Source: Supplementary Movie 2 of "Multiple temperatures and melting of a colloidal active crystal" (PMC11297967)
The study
The authors confine paramagnetic beads (4.5 µm diameter) in a thin layer between glass together with E. coli (strain AB1157, a tumbling wild type) that carry the light-driven proton pump proteorhodopsin. A magnetic field perpendicular to the layer makes the beads repel each other and settle into a triangular lattice, typically 20-25 µm apart. The sample is sealed and the cells use up the oxygen, after which they swim only under green light, faster when it is brighter. The authors study how the bath affects the lattice.

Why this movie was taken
To compare the same bead lattice in the same bath without and with green light, after equilibration. Top panel: Light OFF. Bottom panel: Light ON. The field is 10 mT in both. Imaging is with a 20x objective, with no fluorescent marker mentioned. The printed clock runs from 0 s to 80 s. No scale bar is visible in the frames.

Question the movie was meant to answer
How do the bacteria and the beads behave with the green light off and on, and do the two panels differ?

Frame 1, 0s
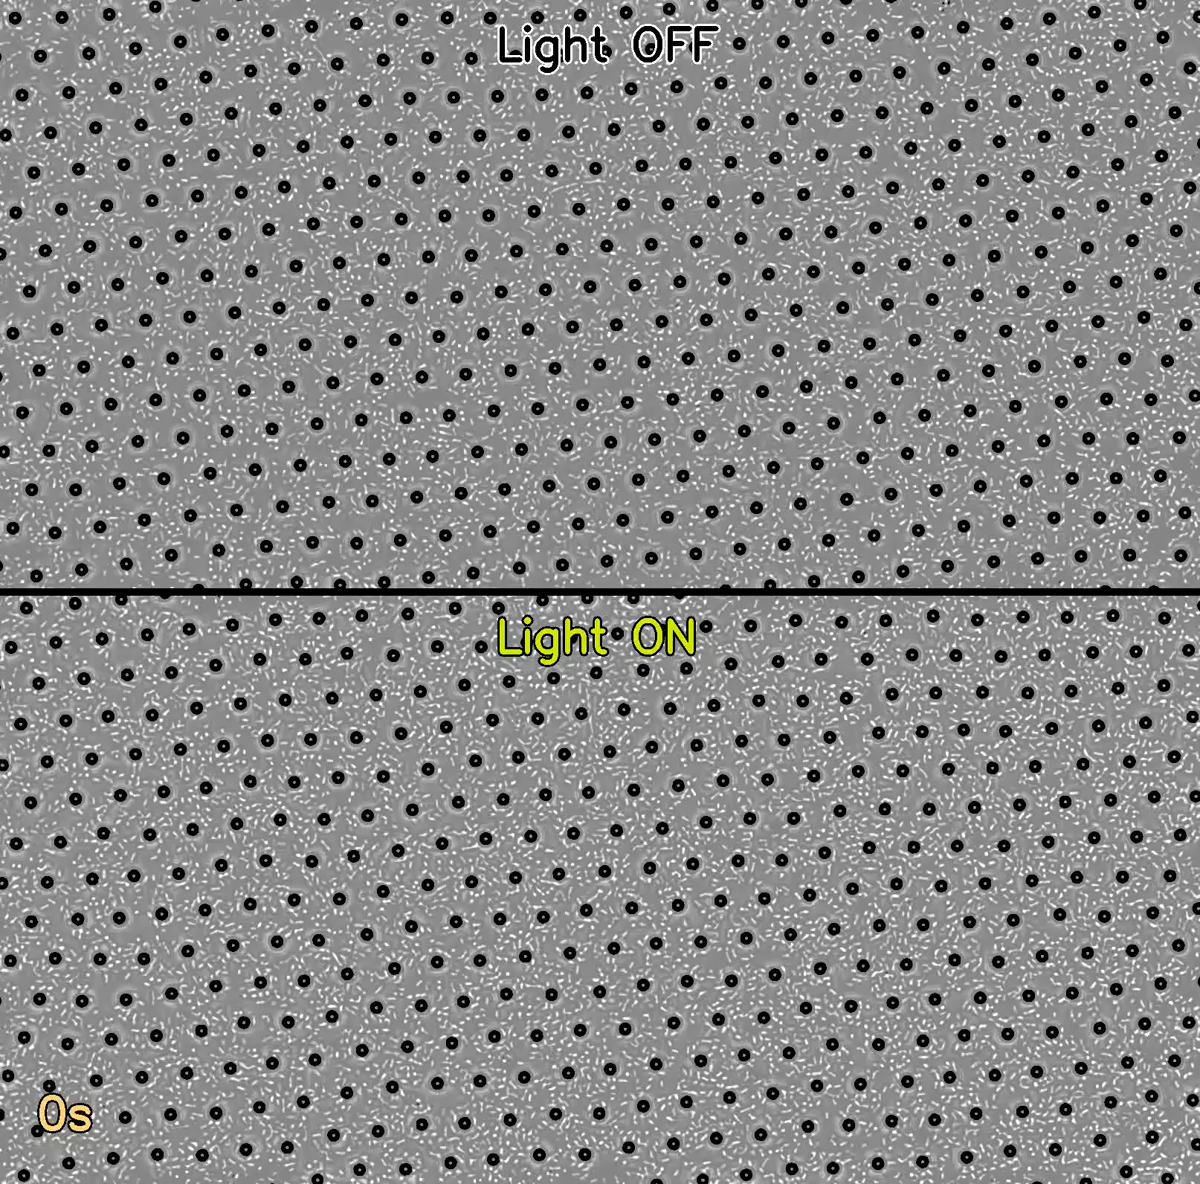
Swimming E. coli here share a thin fluid layer with magnetised beads, so living propulsion acts on a soft crystal. Each cell's flagellar motors are turned by protons flowing back in across the inner membrane. With oxygen used up, respiration can no longer maintain that proton-motive force. Proteorhodopsin takes over under green light by pumping protons out, so light sets swimming speed. As tumblers, these cells should alternate runs with random reorientations, striking beads and stirring the fluid from all sides. The beads are passive: their induced parallel dipoles repel, and each is caged by its neighbours. The experiment asks how far bacterial pushes shake or distort that lattice beyond thermal motion.

At 0 s both panels hold an extended triangular lattice, with abundant cells in the gaps at roughly similar density. The cells appear as short rods or dots, probably according to their tilt, with no obvious common alignment and no dense coat around the beads. The illuminated lattice has slightly more wavy rows and uneven spacing, perhaps because an already active bath displaces its beads, but pre-existing strain or defects could look the same. One still cannot show swimming; successive frames must test whether cells and beads move differently.

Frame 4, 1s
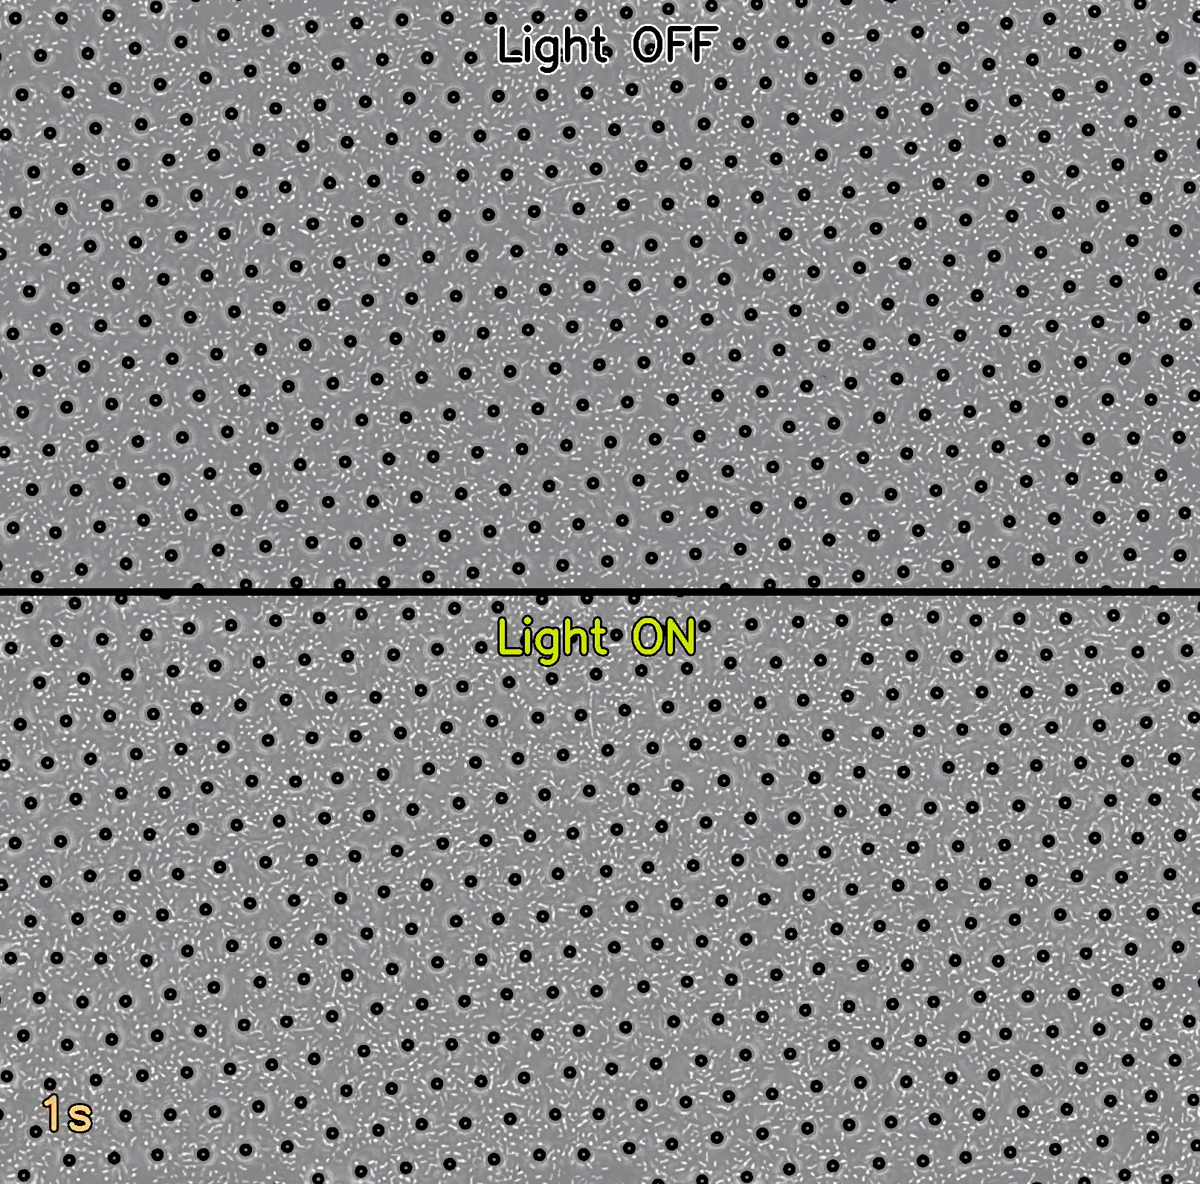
Green light has set the bacteria swimming, and they are already shaking the crystal. Over the first three-quarters of a second the dark cells almost hold their places, shifting only about a third of a micron per quarter second, so most can be recognised from frame to frame. Their jitter fits Brownian motion of cells whose motors lack a proton supply. The lit cells change the pattern between the beads almost completely within a quarter second, as expected if proteorhodopsin is powering propulsion.

Taking the lattice spacing as about 22 µm, the typical lit bead moves 0.6 µm and about one in six moves 1-2 µm, against about 0.26 µm for a dark bead. Even adjacent lit beads move independently, which argues against stage drift or flow through the whole layer and fits separate, short-lived pushes. Every bead keeps its neighbours, so dipolar repulsion still cages it.

Individual lit cells cannot be linked reliably, so runs and tumbles cannot be separated, nor direct collisions from fluid stirring. The bead motion supports the idea that activity contributes to the wavier lit rows, though one second cannot rule out pre-existing strain.

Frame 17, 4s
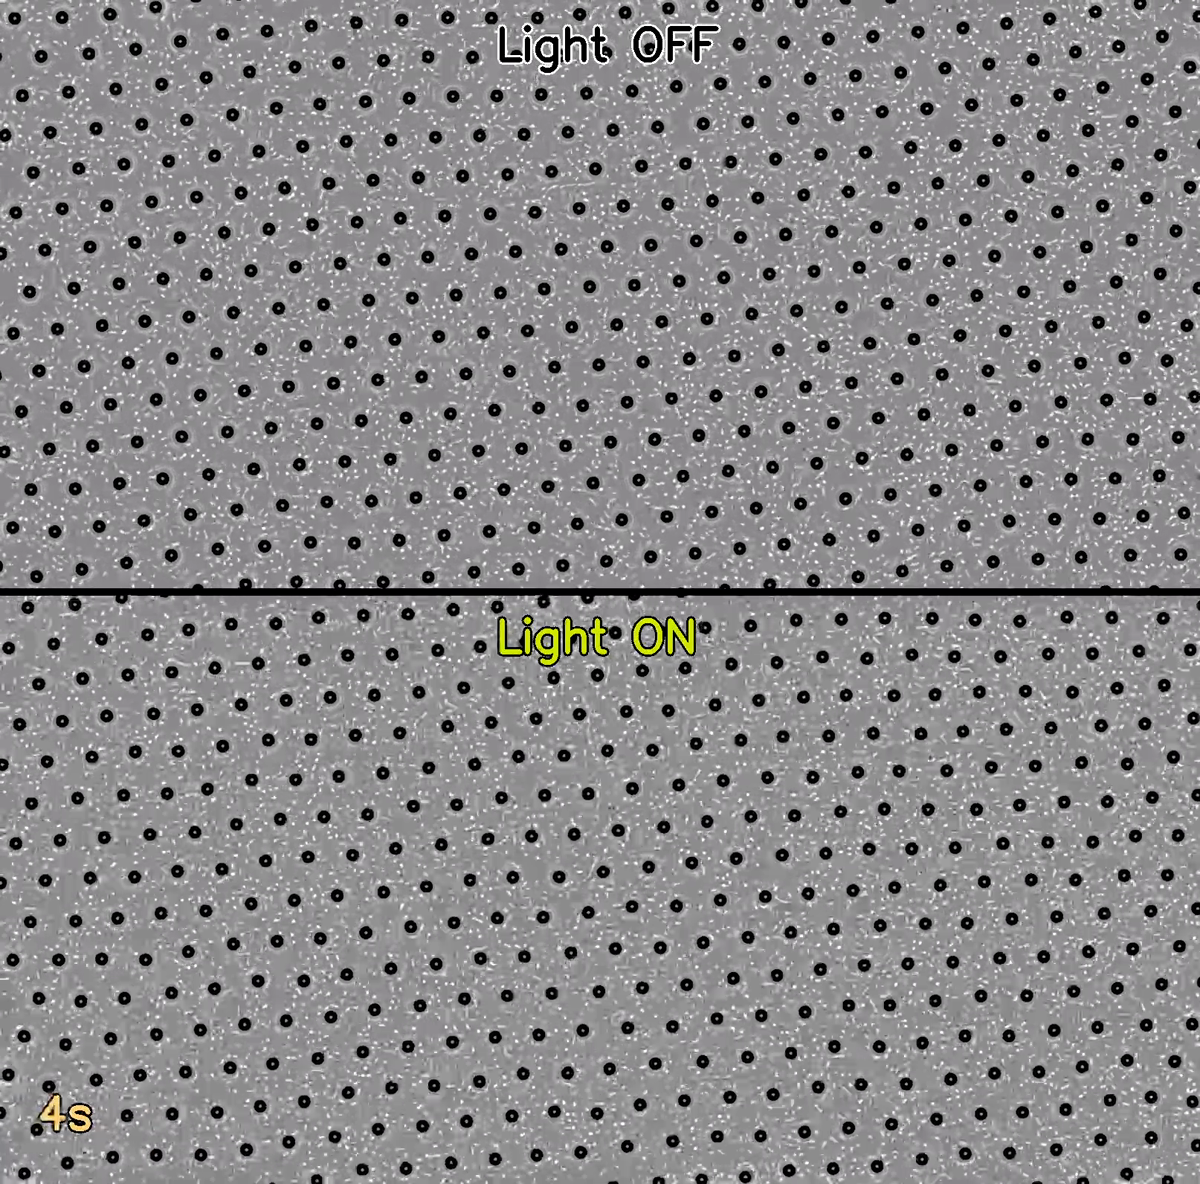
The illuminated bath keeps jostling the beads, but the magnetic cage holds. Over these three seconds the typical lit bead ends about 0.9 µm from its starting site and roughly two in five end 1-2 µm away, in different directions, without exchanging neighbours. Dark beads typically move 0.4 µm. The lit shifts are about half as large again as those in the first second. Quadrupling the wait would double the shift of a freely diffusing bead, so repulsion is already holding the beads back, though they have not yet explored the whole cage. Cells arriving from different sides would keep changing the push, while dipolar repulsion draws a displaced bead back and passes some of the force to its neighbours.

Fewer cells stand out in both panels, most noticeably under light, but video compression probably smooths away faint or moving cells, so this is not evidence of cell loss. Dark cells still resemble their pattern of a second earlier, while lit cells have almost wholly rearranged. The difference in swimming is therefore directly visible, although runs and tumbles are not resolved.

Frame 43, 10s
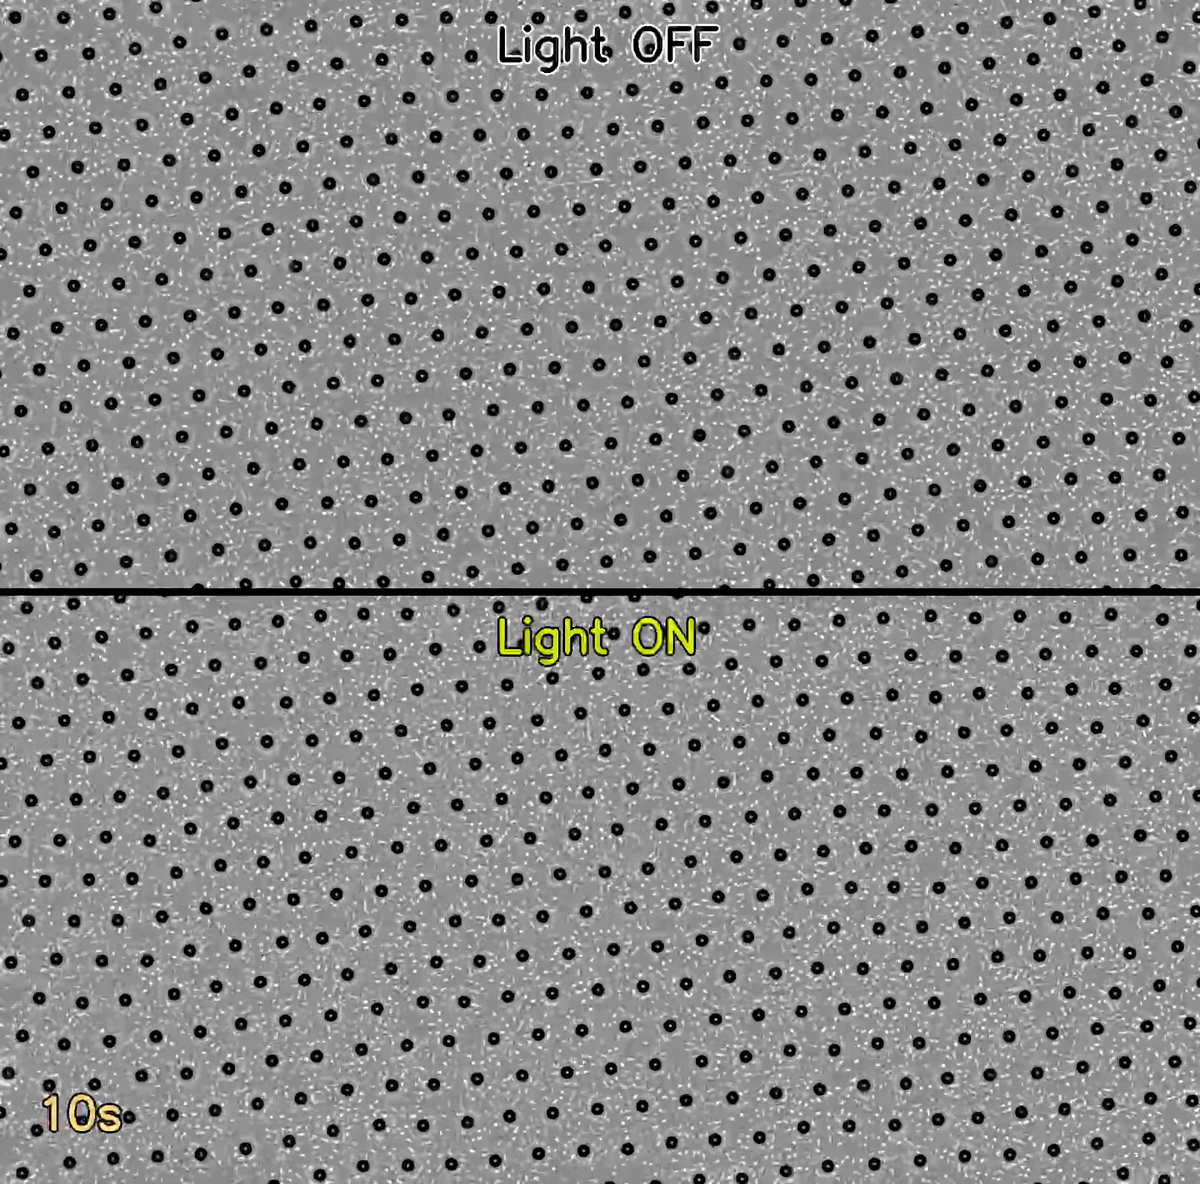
The lit bath goes on rattling its beads without loosening the lattice. After six more seconds the typical lit bead sits about 1.1 µm from its 4 s position, and a few reach roughly 3 µm. Doubling the wait from three to six seconds has increased the shift by only about a fifth, whereas free beads driven by swimmers would wander about 40% farther. This bending toward a plateau strengthens the case for caging: over a few seconds dipolar repulsion restores displaced beads about as fast as cells push them off. I see no neighbour exchanges. Dark beads typically move about 0.4 µm.

Unlike in the first second, some adjacent lit beads now shift the same way. Dark neighbours also share part of their motion, although their cells are not swimming, so repulsion passing displacements along rows is probably enough to explain it. Flow stirred by several cells could add to it.

Cells stand out again in both panels, which supports compression rather than cell loss at 4 s. They remain dispersed, with no visible clustering or lasting coat on the beads.

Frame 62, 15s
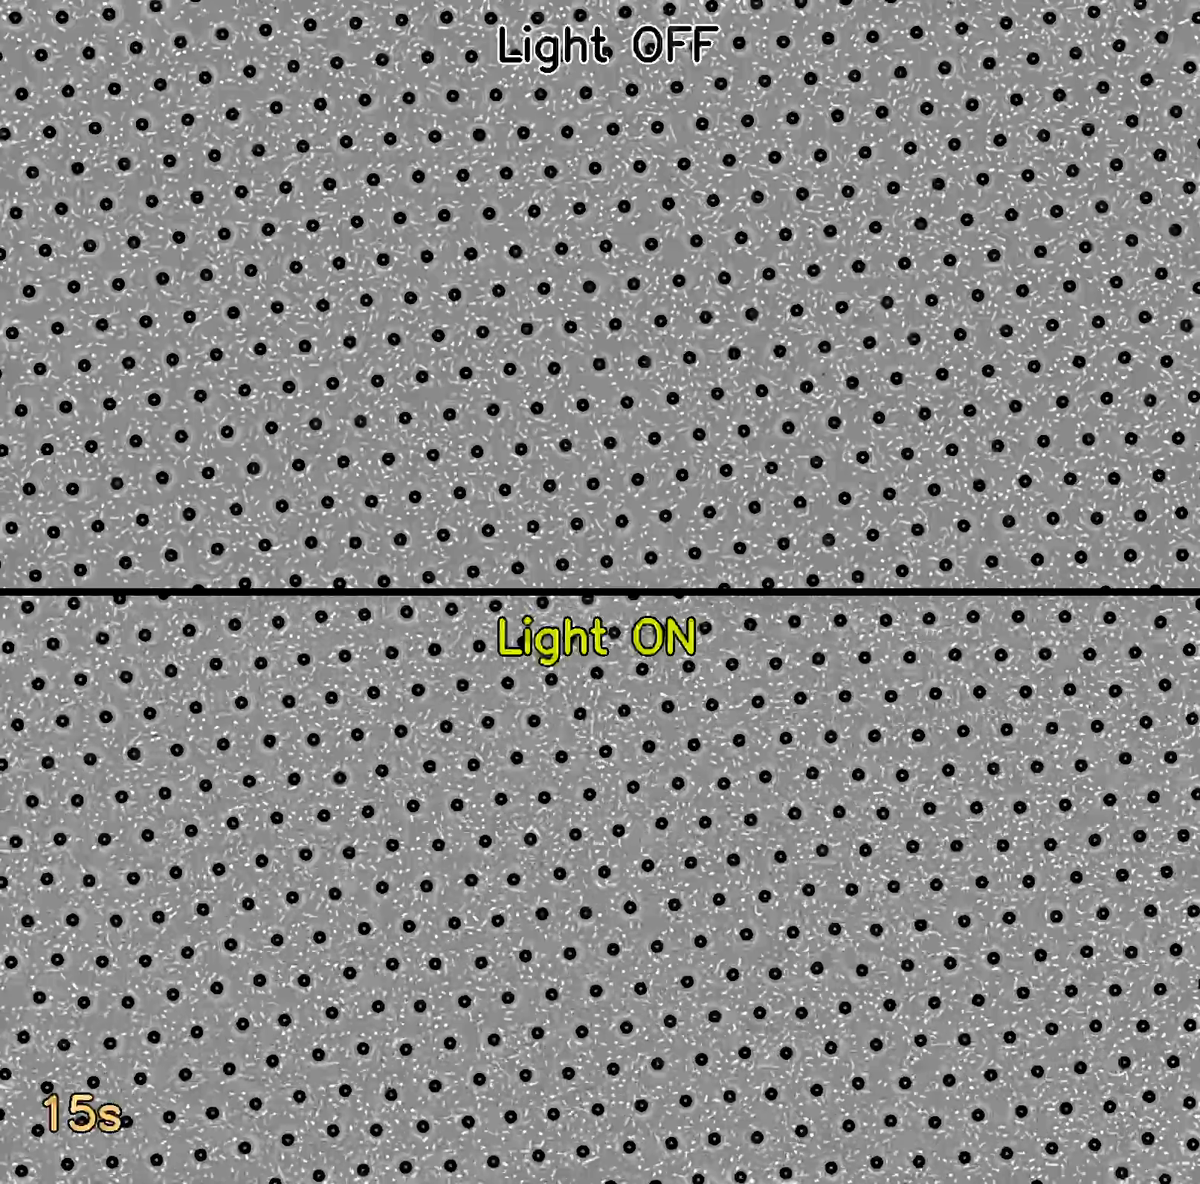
The lit bath stays in a driven steady state: the cells keep kicking the beads, and the lattice neither loosens nor settles. Five seconds on, the typical lit bead lies about 0.9 µm from its 10 s position and nearly half lie more than 1 µm away, while dark beads typically move about 0.4 µm. I again find no neighbour exchanges. This third interval of several seconds with similar displacements supports caging, and shows no sign of fading activity. Proteorhodopsin is therefore probably sustaining a steady proton-motive force, so the flagellar motors do not run down.

Both lattices feel the same field, so the extra motion most simply reflects bacterial forcing. The dark beads' small excursions fit caged Brownian motion, and the dark cells themselves mostly jitter in place instead of swimming. The lit bath resembles a hotter one, but displacement size alone cannot tell whether an effective temperature describes it: kicks from swimmers can persist over a run, unlike thermal ones.

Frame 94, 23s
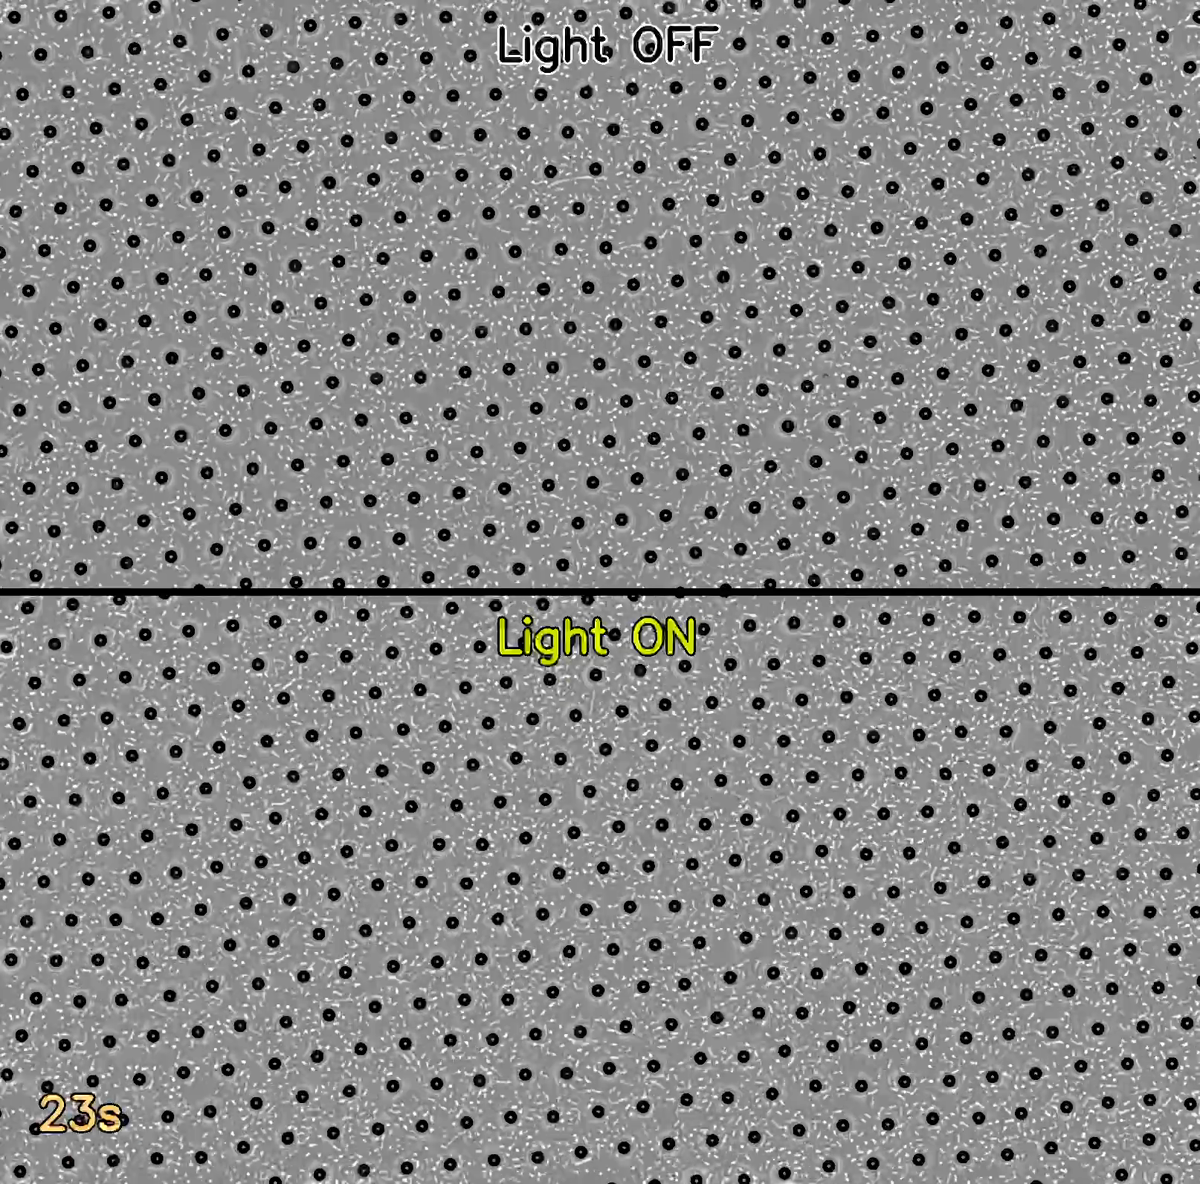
Even over eight seconds, the longest wait so far, the lit bath does not carry beads out of their cages. The typical lit bead ends about 1.1 µm from its 15 s position and a few end about 3-4 µm away. Lit beads cover a little over half of this typical distance within one second and about 70% within two, so kicks and elastic return come into balance over a few seconds. I find no clear neighbour exchanges, and dark beads typically move about half a micron.

The lit crystal also shares its motion locally. Toward its outer side, beads in several successive rows shift about 1 µm one way, while some two or three spacings away shift the opposite way, gently bending the rows without breaking them. Neighbours in the dark lattice share the same fraction of their smaller motion. Dipolar repulsion that spreads local pushes into soft, long-wavelength distortions therefore probably suffices, although flow stirred by many cells could contribute. The cells remain dispersed, with no obvious common alignment to suggest collective swimming.

